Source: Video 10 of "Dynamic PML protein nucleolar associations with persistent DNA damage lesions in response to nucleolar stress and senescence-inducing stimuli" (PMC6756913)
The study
The authors treat human non-cancerous cells, mainly telomerase-immortalised retinal pigment epithelial cells (RPE-1 hTERT), with the topoisomerase II inhibitor doxorubicin, which damages DNA and inhibits ribosomal RNA transcription. They follow by microscopy how PML protein associates with nucleoli.

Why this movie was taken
The text groups it with Videos 8-11, live time-lapse clips of individual PML-nucleolar structures in cells stably expressing EGFP-PML IV (green) and exposed to 0.75 µM doxorubicin. Imaging was done in three sessions, 2-24, 24-48 and 48-72 h after drug addition; which session this clip comes from is not known. The frames are a small crop with two panels: green and red together on the left, red alone on the right. The red is probably RFP-B23 (nucleophosmin, a nucleolar marker used in the paper's two-colour line), although the legend for this group mentions only EGFP-PML IV. Frame interval and scale are not given; no clock or scale bar is visible.

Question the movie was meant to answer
Does the shape of a PML structure at a nucleolus change over time during doxorubicin exposure, and if so, how?

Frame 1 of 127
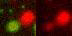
The scene is a small part of the nucleus of a doxorubicin-treated cell, where a nucleolus lies beside a compartment built from PML protein. The nucleolus normally makes ribosomes: RNA polymerase I transcribes the rDNA, and B23 (nucleophosmin) fills the outer granular region where subunits mature. PML normally forms separate nuclear bodies, held together by self-association and SUMO-dependent binding, and mostly stays away from nucleoli. Doxorubicin traps topoisomerase II on DNA and suppresses rRNA synthesis. In other work, such stress makes nucleoli compact and segregate, and draws PML onto their caps as bowls, funnels or balloon-like shells, or around separate nucleolus-derived bodies that contain rDNA and break markers [PMC11466457]. The movie asks whether one such structure changes from one form to another.

At the start, the nucleolus is compact and rounded, with strong signal from what is probably RFP-B23 and no obvious PML coat. Next to it, EGFP-PML forms a rounded body that it fills almost evenly, with no clear rim, and that coincides with a much weaker B23 signal. PML therefore probably encloses or mixes with some nucleolar material, as in a nucleolus-derived structure, though overlap in depth could add to that signal and blur could hide a thin-walled shell. Whether the two bodies are physically joined cannot be resolved. Fainter PML spots nearby are probably ordinary PML bodies; a larger PML structure lies on the nucleolus's other flank, cut off by the crop.

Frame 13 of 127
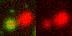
The PML structure keeps its rounded form while its interior becomes richer in B23. From about frame 9 the B23 signal at its centre strengthens, and by frames 12–13 it stands roughly a quarter higher above the nucleoplasm than in the first frames. PML still fills most of the body and is only marginally stronger toward the edge, so a hollow shell is not yet clear. Because PML does not brighten in step, bleed-through is now a weaker explanation for the inner signal, although a small shift in focus could still produce part of this modest rise.

B23 exchanges rapidly between nucleolus and nucleoplasm in other cells, so the enclosed material may simply be taking up more of it. Direct transfer from the neighbouring nucleolus is also possible: weak B23 signal lies between the two bodies, but blur prevents it from proving a bridge. The nucleolus itself stays compact and without a visible PML coat, and the two bodies remain neighbours with no clear fusion or separation.

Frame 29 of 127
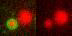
The PML structure hollows out into a closed shell around a B23-containing core, while the neighbouring nucleolus still has no visible PML coat. PML at the centre falls by about 15% from the first frames while PML at the edge hardly changes, as B23 in the core keeps rising and the body widens slightly. B23 and PML moving in opposite directions at the same spot is hard to get from focus alone; probably the enclosed nucleolar material is accumulating B23 and displacing PML toward its surface, where self-association and SUMO-dependent contacts hold it. Against this slow rise the B23 core fluctuates, looking diffuse and shifted toward the nucleolus around frame 21 when the two bodies are close, and compact and central by frame 29.

The weak B23 signal between the two bodies is less evident by frame 29, which makes a lasting broad bridge less likely but does not exclude a thin one. A small PML body beside the shell lies closer to it at frame 26 and is barely detectable at frame 29. It may have merged with the shell or left the focal plane; no fusion is visible.

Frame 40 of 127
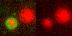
The PML-wrapped body and the nucleolus draw together and then move apart without fusing. They come closest around frame 33, when weak B23 signal fills the space between them and the core looks diffuse and skewed toward the nucleolus. From about frame 36 they separate, and by frame 40 a clear gap shows in both PML and B23. The fading of that signal as they part favours blur overlap or brief contact over a lasting broad bridge; a thin link remains possible. Probably the PML shell helps keep the two B23-rich phases from coalescing, while chromatin movement shifts them, though nuclear rotation could also change their apparent spacing.

The core ends at least as rich in B23 as at frame 29, so the enclosed material keeps its nucleophosmin as the gap widens. PML still forms a closed rim, and the nucleolus still has no visible coat. Faint small PML bodies are again detectable near the shell, so the earlier disappearance was more likely a focal change than a merger, if one of them is the same body.

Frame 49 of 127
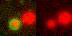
The PML-wrapped body and the nucleolus drift back toward each other, so the separation at frame 40 was temporary. Both shift in the same general direction, probably carried by nuclear or cell movement, but the wrapped body moves farther and the gap narrows modestly by frame 49. Weak B23 signal again reaches into that gap, most visibly from frame 47. Its return with proximity again fits blur overlap or brief contact better than a lasting broad bridge.

The shell remains a separate compartment, and its core continues its slow gain of B23, now roughly two-thirds stronger than at the start of the movie. Its rim blurs at frame 43 but is distinct again by frames 45–46, so this was probably a focus change rather than disassembly. By frame 49 B23 covers the rim on the side facing the nucleolus, but PML itself is as strong there as on the far side, so the shell is not thinner; spill-over from the nearby nucleolus probably causes the overlap. The nucleolus remains compact and without a visible PML coat, and no fusion is seen.

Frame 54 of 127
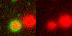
The PML-wrapped body and the nucleolus stay paired as both shift in roughly the same direction, most clearly after frame 50. This shared motion suggests that nuclear or cell movement carries them. The nucleolus moves slightly farther, so spacing narrows a little and weak B23 signal spans the gap at frame 54, but the two bodies remain distinct and do not fuse.

The shell persists, with PML nearly equal on the sides facing and away from the nucleolus at frame 54. B23 is much stronger on the facing side there and the core looks broader and more diffuse. As this recurs when the bodies come close without any matching loss of PML, it gives no good evidence that the shell is opening or B23 is leaving. Small PML bodies nearby come and go between frames, probably by crossing the focal plane, and none visibly joins the shell.

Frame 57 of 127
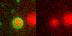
The PML-wrapped body and the nucleolus separate slightly again while moving in the same general direction, so the approach at frame 54 was another temporary one. The nucleolus moves a little farther, and by frame 57 the gap is wider with only weak B23 signal left in it. The nucleolus now runs out of the cropped area, so an apparent loss of its size or B23 cannot be read as shrinkage.

With the neighbour farther away, PML is visible around the whole body, including the side facing the nucleolus, and B23 is confined to a compact core. This supports spill-over from the nucleolus, not an opening shell, as the reason B23 spread across the facing side at frame 54. The core looks stronger at frames 55–56 and dimmer at 57, a fluctuation that probably reflects focus rather than B23 release. The structure keeps its form: a closed PML shell around probable nucleolus-derived material.

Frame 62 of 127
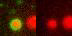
The PML-wrapped body keeps its B23-rich core while sitting clearly apart from the nucleolus, so it behaves as a self-contained compartment. The core's B23 signal recovers from its dip at frame 57 and is strong and compact at frames 61–62, although the gap is now slightly wider. Spill-over from the nucleolus therefore cannot explain most of this signal. The recovery also supports reading the dip as a focus change rather than loss of B23. Beneath such fluctuations the core has clearly gained B23 since the movie began: it now stands nearly twice as high above the nucleoplasm, inside a shell about a tenth wider and with PML depleted from its centre. Filling of the compartment from the nucleoplasm probably drives this swelling.

The PML rim becomes indistinct at frames 58–59 and is sharp again by 60–61, too brief and reversible to suggest that the shell disassembled and rebuilt. Both bodies drift in the same general direction, but the nucleolus moves farther and their relative orientation changes slightly, probably through nuclear rotation or local chromatin movement. The visible part of the nucleolus still carries no PML coat.

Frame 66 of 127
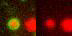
The PML-wrapped body holds its form as a closed shell around a B23-rich core, while the nucleolus changes position slightly relative to it. Both drift in the same general direction with little net change in the gap. The nucleolus also shifts sideways past the body, so their relative orientation has turned a little by frame 66. Small nuclear rotation or local chromatin movement could cause this. It gives no sign of a rigid link, but a flexible tether would also permit it.

PML is about equally strong on the sides facing and away from the nucleolus throughout, so the shell is not a polarised cap; what differs at frame 62 is that B23 lies somewhat toward the nucleolus, and by frame 66 it is more central. The core's B23 signal varies only slightly, with no sustained gain or loss, so the filling seen earlier has slowed. The nearby small PML bodies fade or shift toward the edge of the crop, and none visibly joins the shell.

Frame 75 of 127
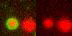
The PML-wrapped body and the nucleolus make another small approach without fusing, and the shell keeps its form. The gap is widest around frame 69. Both then drift in the same general direction, with the nucleolus moving farther, so the gap is slightly narrower by frame 75 than at frame 66. This again fits nuclear or chromatin movement changing their spacing. More of the nucleolus is back in the crop, still rounded and compact.

The bodies stay farther apart than at frames 49 and 54, and PML is distinct all round, with a nearly even rim at frame 75, as expected if nucleolar spill-over caused the earlier overlap. The rim is now also modestly richer in PML than in the forties, so the shell may be recruiting more as it stretches around its core. The B23 core dims around frames 69–71 and is strong and compact by frame 75, a reversible change probably due to focus. A faint spot at the nucleolar edge in several frames could be a small PML body lying against or over it, but it does not form a cap.

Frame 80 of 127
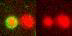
The PML-wrapped body and the nucleolus remain separate neighbours, and the shell keeps its closed form. Both drift in the same general direction. The nucleolus moves farther, mostly between frames 78 and 80, so it swings level with the body and comes slightly closer. This small turn of the pair probably reflects nuclear rotation or local chromatin movement. Weak B23 signal again reaches across the gap at frame 80, as in earlier approaches, and blur overlap still explains it as well as a thin link would.

The core's B23 signal dips around frames 76–78 and recovers by 79–80, so there is no sustained loss. PML still surrounds it at frame 80 but overlaps more with B23 on the nucleolar side, which nucleolar blur or tilt could produce without any opening. The nucleolus, now almost wholly in view, is compact and uncoated; the faint spot at its edge is no longer distinct by frame 80, so it gives no sign of a growing PML cap.

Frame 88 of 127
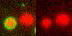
The nucleolus and the PML-wrapped body shift relative to each other again without fusing. The nucleolus moves gradually past the body's level, mostly after frame 83, while the body moves slightly away and the other way. By frame 88 the pair has turned and the gap is marginally wider. These partly opposed movements cannot be whole-cell drift alone, so nuclear rotation or local chromatin movement probably contributes; a flexible tether remains possible.

The shell stays closed in outline. PML is distinct around the core, including on the nucleolar side, at frames 83–85, so its overlap with B23 there at frame 80 was not a lasting opening. At frames 87–88 rim and core mix more, although the nucleolus is no closer; tilt or focus probably explains this better than neighbour blur. The B23 core persists. A faint spot at the nucleolar edge returns at frames 83–84 and fades by 87, and one small PML body nearby becomes clearer, but neither forms a cap or joins the shell.

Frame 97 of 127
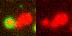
The PML compartment lets part of its B23-rich content out, and this joins the nucleolus. Through frame 94 the shell stays closed in outline around a compact core that is at its fullest. At frame 95 the core bulges beyond the rim obliquely toward the nucleolar side, while the nucleolus is still separate. At frame 96 the bulge has become a curved strand of B23 linking the two, and by frame 97 a broad neck. The B23 left inside has already fallen by about a fifth, the shell has begun to shrink, and PML is returning to its centre.

Loss inside with gain outside, starting at the shell, favours escape and coalescence over an approach or focus change, since spacing had barely changed beforehand. A lobe growing from the nucleolus fits less well, because the core protrudes first. Probably the PML network gave way locally and the two liquid-like, B23-containing phases touched and merged; overfilling of the swollen shell could have strained it. No hole is resolved: PML at the exit side is only about a tenth weaker, no more than in earlier fluctuations. PML stays behind around residual B23, without spreading over the nucleolus.

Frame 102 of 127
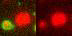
The nucleolus absorbs the B23-rich extension and rounds up, which supports the reading that the escaped core merged with it. The extension is still broad at frame 98, shortens through frames 99–100, and by 101–102 the nucleolus is nearly round and larger than before the transfer. A faint B23 link to the shell remains at frames 98–99 and then breaks. This is how a liquid-like body relaxes after fusing; in other human cells the neck between fusing nucleoli is visible only for minutes and rounding takes hours [PMC6879204]. A brief approach or focus change becomes a poorer explanation.

The PML structure is left behind as a separate, smaller body. Its B23 keeps falling to a low near frame 101, with more than 40% of the earlier content gone, while its width shrinks by about an eighth. PML fills the body almost evenly again, probably because the shell has collapsed inward around less content, so it resembles the structure at the start of the movie. From frame 98 PML also extends as a short projection toward the nucleolus, perhaps the edge of the former opening, though a small adjacent PML body could look the same. By frame 102 a B23-poor gap separates the two, and the nucleolus has gained no PML coat.

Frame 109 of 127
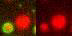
The PML structure rounds up and closes again, so the opening near frame 95 looks like a temporary breach rather than the end of the shell. The short PML projection toward the nucleolus is still visible at frame 103, is shrinking at 104, and is gone by 105. By frames 107–109 PML forms a nearly even rim around a central B23 core. Self-association of PML probably draws the loose edge back and reseals the shell, although a small adjacent PML body merging with it or leaving focus could look similar.

The core's B23 signal dips at frame 105, then is broader and somewhat stronger at 108–109 than at 102. The remnant may be taking up B23 from the nucleoplasm again, as probably happened early in the movie, but a rise this small could also come from focus.

The nucleolus stays round and uncoated as both bodies drift together, still separated. A faint PML spot at its edge at frame 103 does not develop into a cap.

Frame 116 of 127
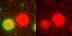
The resealed PML shell holds and refills: it stays closed through frame 116 while its B23 core grows stronger than at 109 and the body widens slightly. The rise is not steady, and focus could explain single-frame swings, but gain of B23 with a distinct PML rim repeats what the structure did early in the movie. It fits B23 entering from the nucleoplasm and binding retained nucleolar material, because no lasting bridge to the nucleolus is visible. The core has not clearly regained the strength it had before the breach.

The two bodies drift together and end slightly closer, without fusing. At frame 116 B23 lies toward the nucleolus, but PML is almost equally strong on both sides, so this is probably spill-over from the neighbour and not a second opening. The nucleolus ends round and uncoated, with no B23-rich extension. Its apparent area has fallen back to about what it was before the merger, which could mean compaction, B23 passing back to the nucleoplasm, or a focus change; the merged material shows no sign of separating again.

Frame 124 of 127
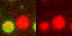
The resealed PML shell stays closed, and its core keeps its B23 and gains at most a little more, so the structure again behaves as a separate compartment around nucleolar material. Refilling has slowed: the core has regained roughly half to two-thirds of the B23 it lost in the breach, and the shell has widened part of the way back. The signal is broad and soft at frame 117, compact and stronger at 120–121, and both broad and fairly strong by 124, so small changes within this interval could come from focus. PML surrounds the core on the nucleolar side at frames 119–121. At frame 124 PML and B23 overlap more across the upper part of the body, as in earlier reversible blurs.

The shell and nucleolus drift together with little lasting change in spacing and no fusion. The nucleolus flickers in outline but remains compact and uncoated, so absorbing the escaped material has not visibly drawn PML onto its surface.

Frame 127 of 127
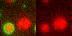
The movie ends with the PML structure resealed: a closed shell around a compact B23-containing core, beside a rounded nucleolus without a PML coat. PML and B23 still overlap across the upper part of the body at frame 125, but PML rims that part again by 126–127, so the mixing at frame 124 was probably tilt or focus. The core is narrower and no stronger at 126–127 than at 124, so refilling has levelled off, but it remains well above its low just after the breach, and PML is again depleted from the centre. Both bodies drift together, still separated by a B23-poor gap.

For the movie's question, the shape does change. A nearly solid PML body slowly hollowed and swelled into a shell as it filled with B23, released part of its content to the nucleolus around frames 95–97, collapsed to a smaller, nearly solid body, then closed and partly refilled. PML therefore seems to form a self-repairing barrier here. What triggered the breach remains unseen.

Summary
In this doxorubicin-treated cell, a PML compartment containing probable B23 lies beside a compact nucleolus that never gains a visible PML coat. At frame 1 PML fills the body almost evenly and B23 is weak. By frames 60–94 the core's B23 is nearly twice as strong, PML is depleted from the centre, and the shell is about a tenth wider, probably because nucleolus-derived material takes up exchanging B23. The two bodies repeatedly approach and part (close near frames 24, 33 and 53–54) without fusing, so PML probably helps keep two similar liquid-like phases separate.

Around frames 95–97 this barrier appears to fail. The core bulges out, a curved strand of B23 links it to the nucleolus at 96, and the nucleolus absorbs the extension by 101–102. More than 40% of the shell's B23 is gone by then. PML collapses into a smaller, nearly solid body with a short projection, which disappears by 105. A rim is back by 107–109, probably through PML self-association, and the core regains roughly half to two-thirds of its loss by 117–124, then levels off. Elapsed time is unknown.

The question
The movie answers largely: this PML structure changes shape, slowly and then abruptly. It hollows and swells through frame 94, releases content toward the nucleolus at 95–97, is smaller with a projection at 98–104, and is a closed shell again from 107, partly refilled by the end. Frames 94–102 show the change best, because B23 falls inside the shell while the nucleolus gains an extension. At frames 49, 54 and 116 B23 overlaps the rim facing the nucleolus, but PML is equal on both sides, so these were not openings. Even at the breach no hole in PML is resolved.

The structure does not become a nucleolar cap, and its origin precedes the clip. In other work such nucleolus-derived structures arise from PML funnels when RNA polymerase I resumes activity [PMC11466457]. In a companion clip (Video 8) a PML shell also opens on one side of its B23 core, but there PML stays attached as a cap. One small, blurred structure, with unknown timing and session, cannot show how common this is or that doxorubicin caused it.

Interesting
First, material wrapped by PML apparently rejoins the nucleolus (frames 95–102), so wrapping may be reversible storage rather than permanent disposal. I am fairly confident of the transfer, less of its mechanism. Photoconvertible B23 activated only inside shells, imaged in 3D, would test it.

Second, the structure may cycle: fill, swell, release, collapse, reseal, refill. The nearly solid, B23-poor body after the breach resembles the one at frame 1, so the clip may begin after an earlier release. That is a guess from one release. Longer 3D movies that relate shell size and core B23 to release, and laser cutting of shells with wild-type PML and SUMO-binding mutants, would test overfilling and repair.

Third, the core gains B23 twice without visible fusion (frames 1–60 and 105–117). B23 may cross a closed shell and bind retained rRNA or rDNA. Confidence in the gain is moderate to high, because PML at the centre falls as B23 rises, which focus does not easily explain; confidence in the route is low. FRAP of core B23, with RNA/rDNA FISH afterwards, would test this.

